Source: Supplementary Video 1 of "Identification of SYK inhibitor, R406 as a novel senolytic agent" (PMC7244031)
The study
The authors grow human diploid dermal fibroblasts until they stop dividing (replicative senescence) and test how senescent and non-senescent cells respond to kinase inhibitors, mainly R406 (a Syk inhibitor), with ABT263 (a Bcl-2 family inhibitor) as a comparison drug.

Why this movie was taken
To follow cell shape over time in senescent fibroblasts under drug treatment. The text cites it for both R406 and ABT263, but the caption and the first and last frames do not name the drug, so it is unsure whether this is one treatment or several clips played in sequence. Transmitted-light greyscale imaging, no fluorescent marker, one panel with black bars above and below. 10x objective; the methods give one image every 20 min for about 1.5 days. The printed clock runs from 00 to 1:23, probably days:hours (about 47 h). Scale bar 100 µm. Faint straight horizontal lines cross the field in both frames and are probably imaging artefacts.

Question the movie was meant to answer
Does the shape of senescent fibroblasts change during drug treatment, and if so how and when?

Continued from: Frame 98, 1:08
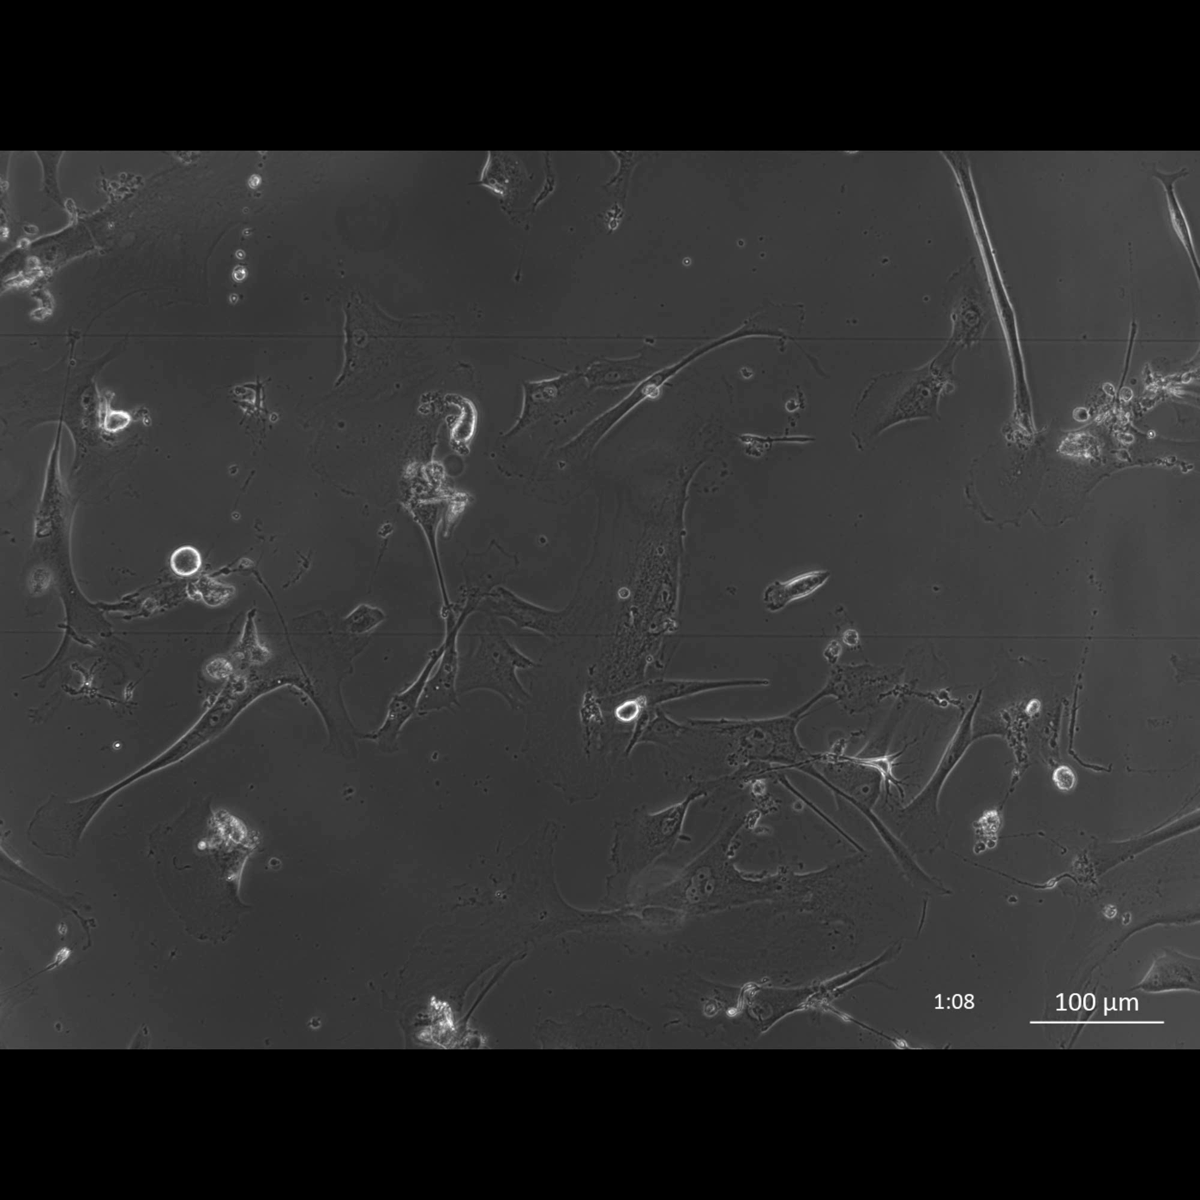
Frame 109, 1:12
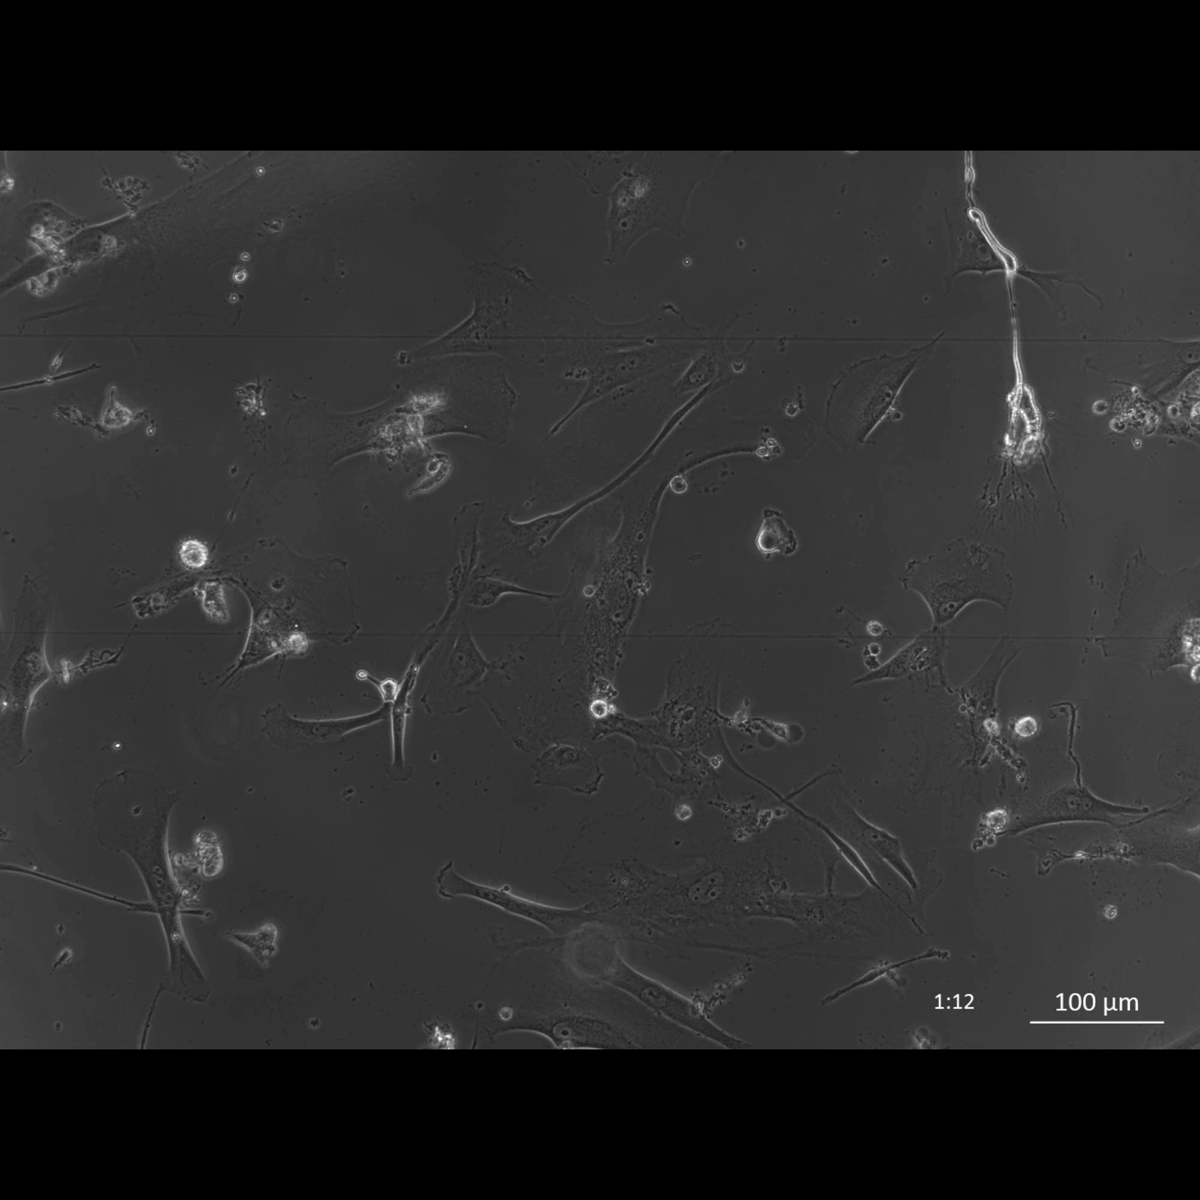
The upper-right cable, taut since 1:06, now collapses. It thins until about 1:10; by 1:11 it is kinked and refractile, and by 1:12 its lower end is a bright crumpled mass above branched retraction fibres. Contraction has probably outrun adhesion, though caspase activity is unseen. A small angular fibroblast that has crept onto its flank stays flat, so the failure does not pass by contact.

The spiky star right of centre lyses sooner than earlier remnants, under three hours after it formed: it keeps its arms until about 1:10, then becomes granular with clear bubbles. The flat cell beside it crawls away behind a broad lamella, so a dying neighbour does not stop protrusion. In the left-hand cluster, the long-smooth sphere finally turns knobbly at 1:12, after some seven hours rounded, probably late blebbing.

The body beside the granular cell stays round and shrinks somewhat, further weakening division. A small spread fibroblast pressed against it rounds up around 1:09, blebs, and is flattening again by 1:11, so two touching cells can briefly mimic a cleaving one. Rounding thus remains reversible in some survivors.

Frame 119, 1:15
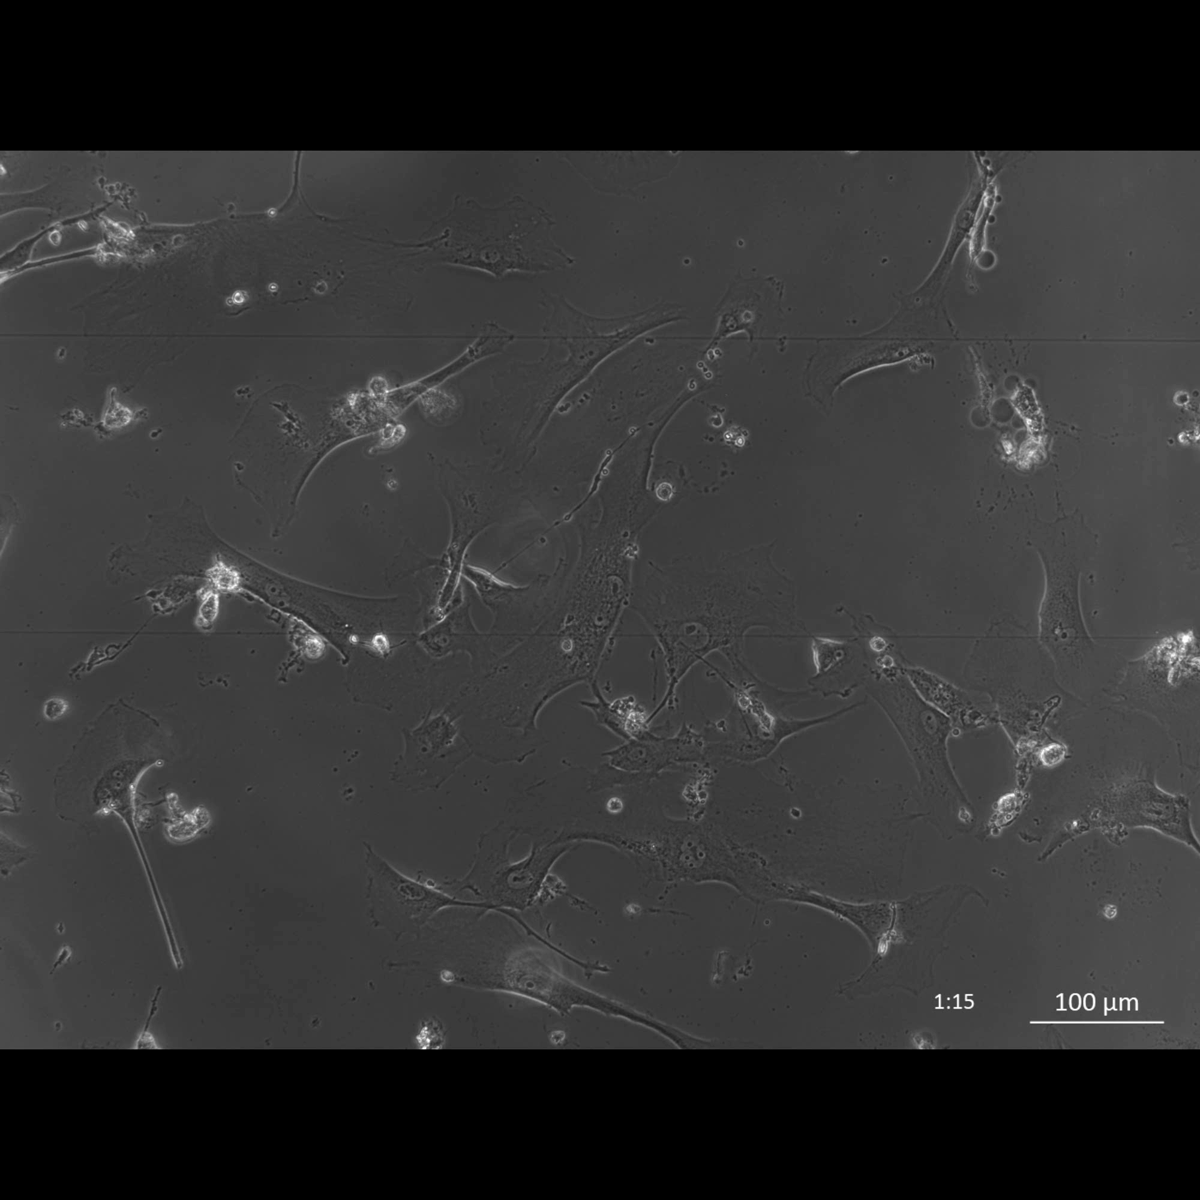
The collapsed upper-right cable now appears to lyse. Its shaft and crumpled end keep bright, largely smooth outlines from 1:12 until the start of 1:15, then within about 20 minutes both break into granular debris with clear, round blebs. A contracted cell can thus hold for three to four hours before its membrane fails quickly, probably by secondary necrosis, as its ion control and ATP give out. The crumpled shape alone does not show when death began.

Survivors behave very differently. The flat cell next to the lysed star releases its neighbour, turns its lamella and travels some 80 µm, so its actin and adhesion turnover still work. The compact bright body to its left puts out a thin edge in 1:13 and spreads enough by 1:14 to show a nucleus, so it was a live rounded cell.

The long central cable is the tail of a fibroblast whose nucleus lies at its lower end. That body pulls away toward the left-hand cells, and from 1:14 to 1:15 the tail parts at its upper end and thins into beads. The body stays attached, so I read this as tail release; beading alone therefore does not prove death.

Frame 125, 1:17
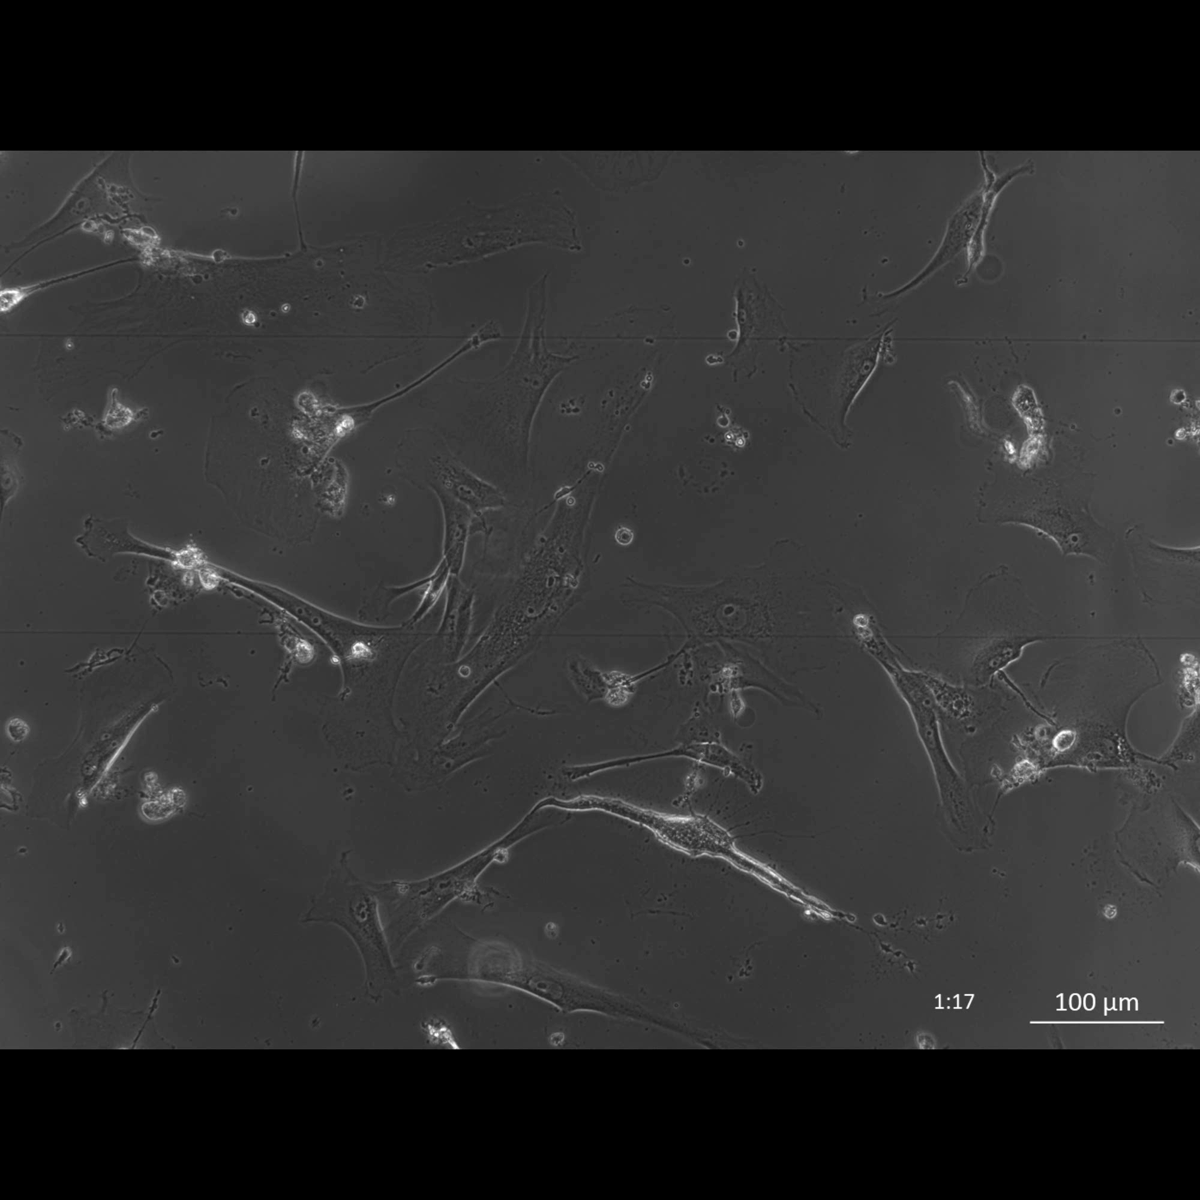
Contraction now sweeps through a large fibroblast along the lower centre, advancing from one end rather than all at once. Its branched right-hand end is still spread at the start of 1:16. Within 20 minutes that end turns refractile, and over the next hour the change moves back past the cell body, leaving a taut cable and a trail of detached fragments. Adhesions probably failed first at that tip, so myosin tension drew the rest inward. It has not beaded, so it may still recover.

The lower-left fibroblast shows the benign version: its long tail shortens over about an hour, while the body stays flat and attached. At far right, cells open broad, thin lamellae, so protrusion continues alongside loss. The central cell that shed its beaded tail flattens again among the left-hand cells, with a clear nucleus, while fragments of that tail still lie over the granular cell, supporting tail release.

Dead material is mobile: a dull granular body in the left-hand cluster swings round and lodges against the living flat cell there, probably by drift and adhesion.

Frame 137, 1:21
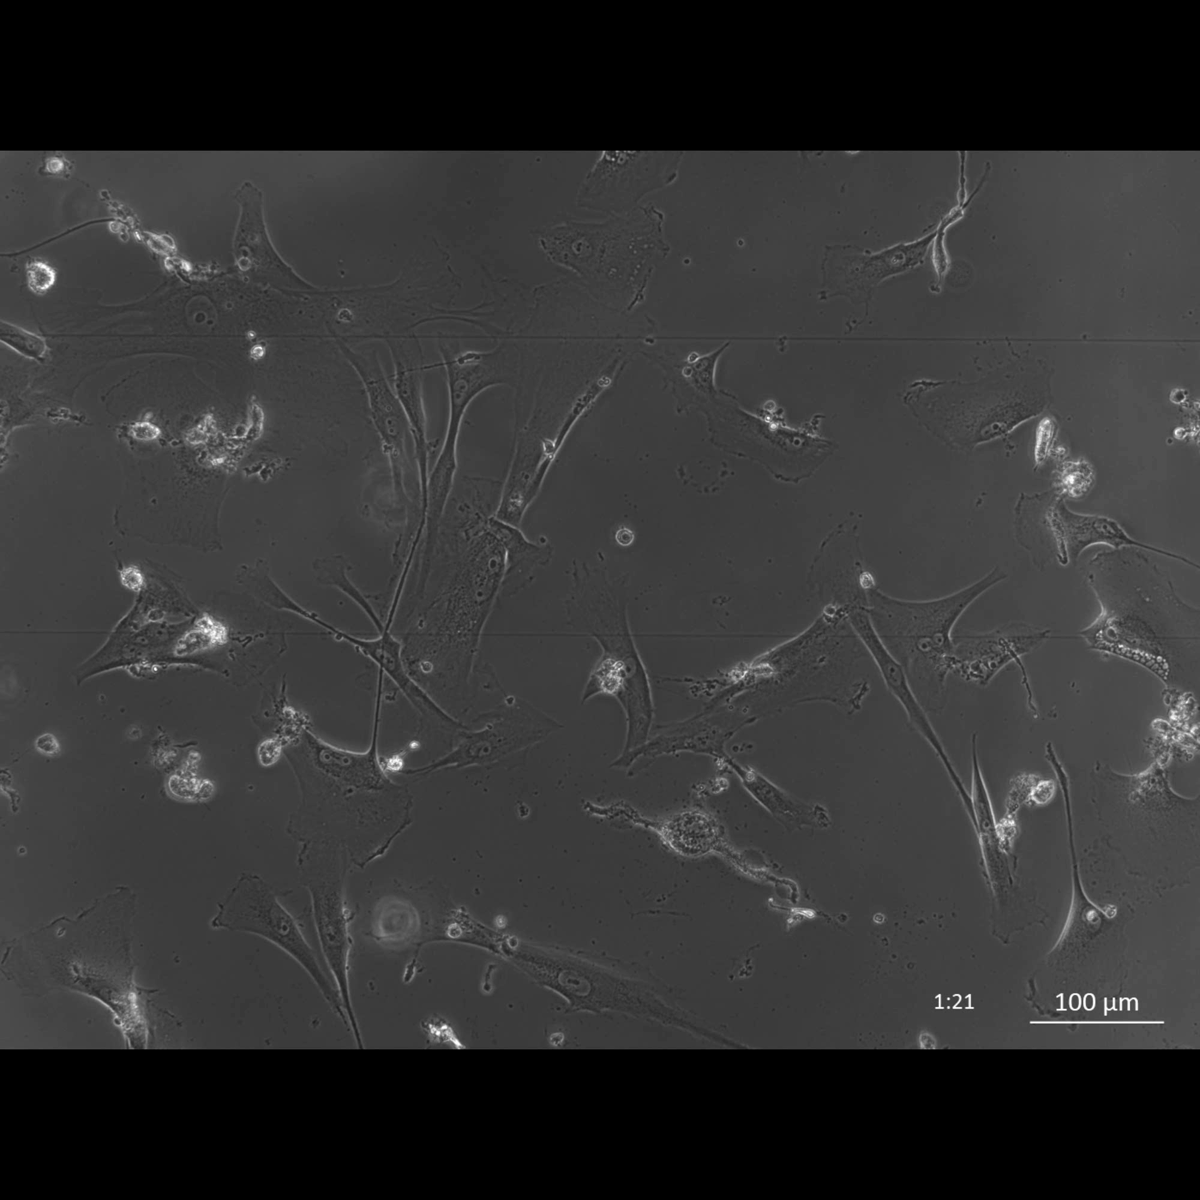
The large lower-centre fibroblast does not recover: I left that open at 1:17, but its contraction proves terminal. Its link to the flat neighbour lets go by 1:18, and it then holds as a taut, refractile cable until 1:20. By 1:21 it is a granular ball with dull, crumpled arms. Several hours of intact contraction thus end in about an hour or less, again suggesting late membrane failure, probably secondary necrosis. Beading is not a required intermediate.

The long fibroblast beneath the left-hand debris thins similarly but lives. Its far end draws into a small bright knob and the tail breaks into beads, while its body flattens at the other end into a broad lamella with a clear nucleus. A still-attached, protruding body therefore seems to mark survival better than the tail's fate.

The cell below it crawls up among the debris and spreads into a triangle carrying some of it; I cannot tell adhesion from engulfment. Near the granular cell, survivors stretch into long, aligned spindles, so traction persists as death continues.

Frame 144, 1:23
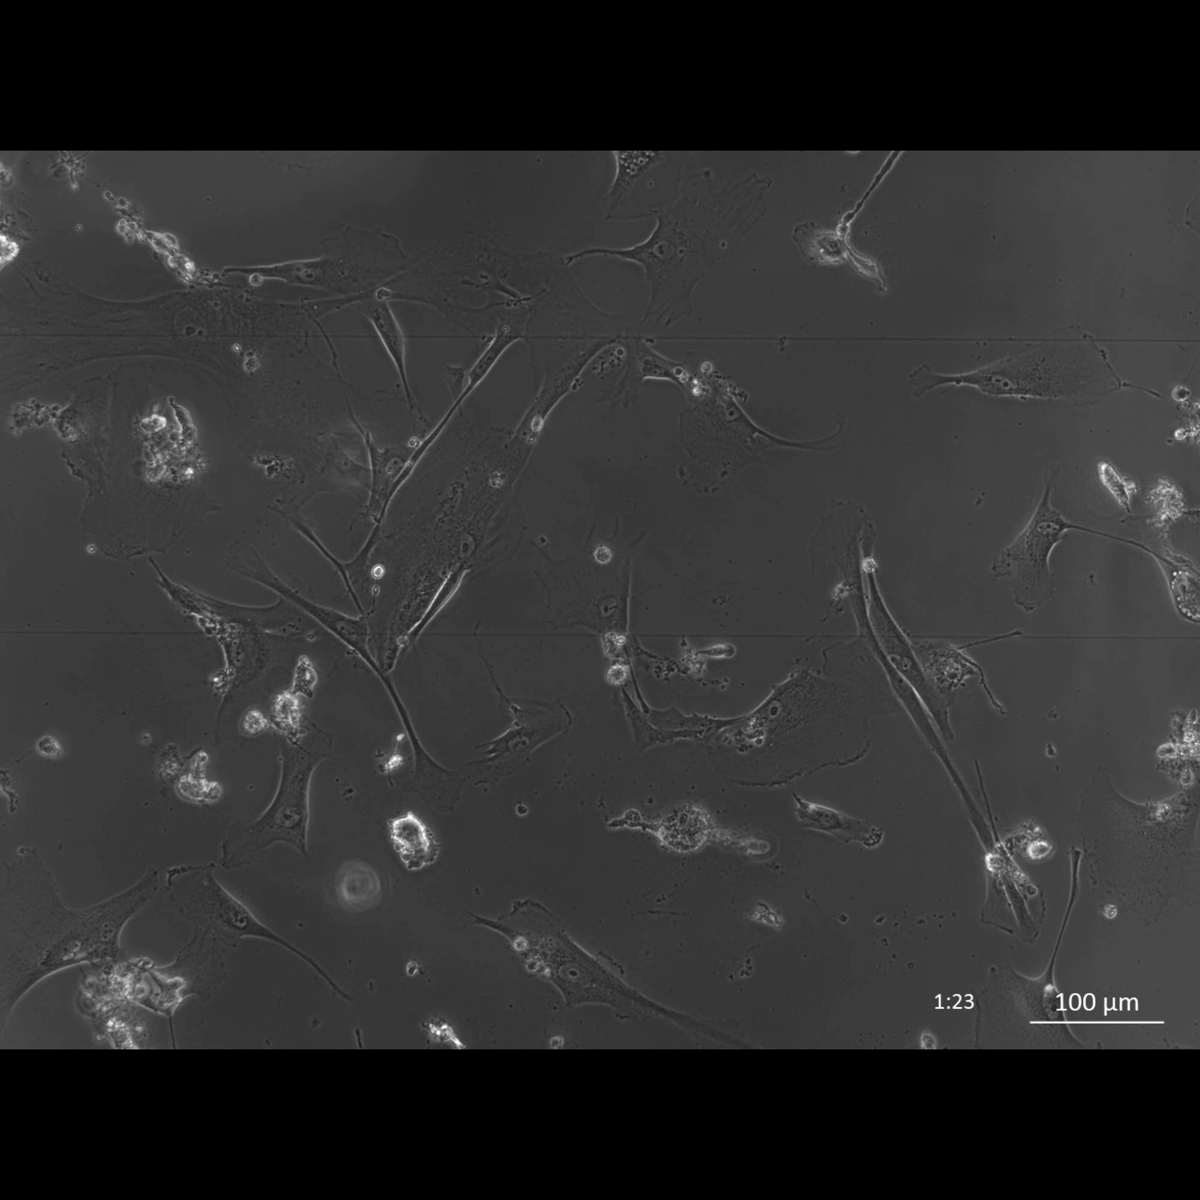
One more fibroblast collapses, unusually directly, as the film ends. The flat cell below the left-hand debris loses its long tether by 1:22, pulls in its upper edge and compacts over about an hour, keeping a visible nucleus and spread front until the last interval. Within about 20 minutes it then becomes a bright, knobbly body. That suits apoptotic contraction and blebbing, but one frame cannot show whether it dies or recovers. Its spindle-shaped neighbour meanwhile crawls past and spreads where it had been.

The triangular cell above loses most of its debris, which shifts intact to the adjacent cluster, so I now favour surface adhesion over engulfment. The lysed lower-centre cell keeps shrinking.

At upper right and right of centre, flat cells narrow or draw in, fate unknown. Many others remain attached, so over two days shape changes by asynchronous, partly reversible contraction and abrupt terminal collapse. Without a named drug or control, the cause stays open.

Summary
Spread fibroblasts balance myosin tension against integrin adhesions and cortical actin, and in these cells that balance fails one cell at a time. At clock 00 most are broad and flat, though a few already look stressed. One cell rounds and blebs by 01, and more processes collapse or bead by 02. A taut cable at lower left holds for about an hour, then breaks into refractile beads within about 20 minutes at 07. Similar collapses recur at about 09–10, 14, 18, 1:01, 1:11–1:12, 1:17 and 1:23. From 18 onward, contracted remnants turn dull and granular, often with ballooning blebs, as at the bottom edge at 18, upper right at 1:15 and lower centre at 1:21. In the cases I could time, this came about three to five hours after contraction and took 20–40 minutes, probably secondary necrosis, in which ballooning is known elsewhere (PMC5216131). Survivors keep crawling, shedding tails and re-spreading: the central cable stays taut for hours, frees its tail around 17 and flattens. One small cell rounds, cleaves and yields two spreading bodies between 03 and 06, almost certainly a division, so the culture holds at least one cycling cell. By 1:23 debris is common, but many fibroblasts remain attached. Caspase activity and membrane permeability were not measured.

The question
The movie answers partly. Shape clearly changes: flat cells narrow into spindles or cables, or crumple directly, then either re-spread or collapse into beads, knobbly bodies and granular debris. Comparing 00 with 07, 1:12 and 1:23 shows this. Changes begin by 01–02 and continue to the end without synchrony. Contraction takes from under an hour to many hours, whereas terminal collapse usually takes 20 minutes to two hours. The movie is one continuous field, but it cannot attribute this to R406 or ABT263: the drug is unnamed, the field includes no untreated control, and some cells were stressed at the start. Two companion clips, also unlabelled, behave differently: in one, many cells narrow or round within about three hours, and in the other most stay spread with scattered collapses. So the timing here is intermediate, and some background loss is likely. ABT263 is known to trigger intrinsic apoptosis in replicatively senescent dermal fibroblasts (PMC9440251), but shape alone cannot establish apoptosis here.

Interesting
First, contracted cells keep smooth outlines for about three to five hours, then lyse in 20–40 minutes. The delay is fairly constant although collapses are scattered over two days, which suggests a timed programme after commitment, perhaps apoptosis followed by caspase-driven membrane rupture. I am confident of the sequence, moderately of the mechanism. Imaging a caspase-3/7 reporter with propidium iodide, with and without a caspase inhibitor, would test it.

Second, cables, rounding and beaded tails can all precede recovery; an attached, protruding body seems to predict survival better. Adhesion strength may set the threshold. Confidence is moderate, since few cells were followed. Live actin and paxillin imaging with traction microscopy, plus ROCK inhibition or a stickier matrix, would test whether tension drives collapse.

Third, one small cell divides within about two hours, whereas two others stay spherical for roughly seven and fourteen hours before blebbing. The long-rounded cells may be stalled in mitosis, or simply detached and dying. If the former, part of the toxicity could fall on residual cycling cells rather than senescent ones. Confidence in the division is high, in stalling low. A histone marker with p16 or senescence-associated β-galactosidase staining of the same cells would separate these.

Survivors also carry dead remnants without clearly engulfing them; pH-sensitive labelling would test that.

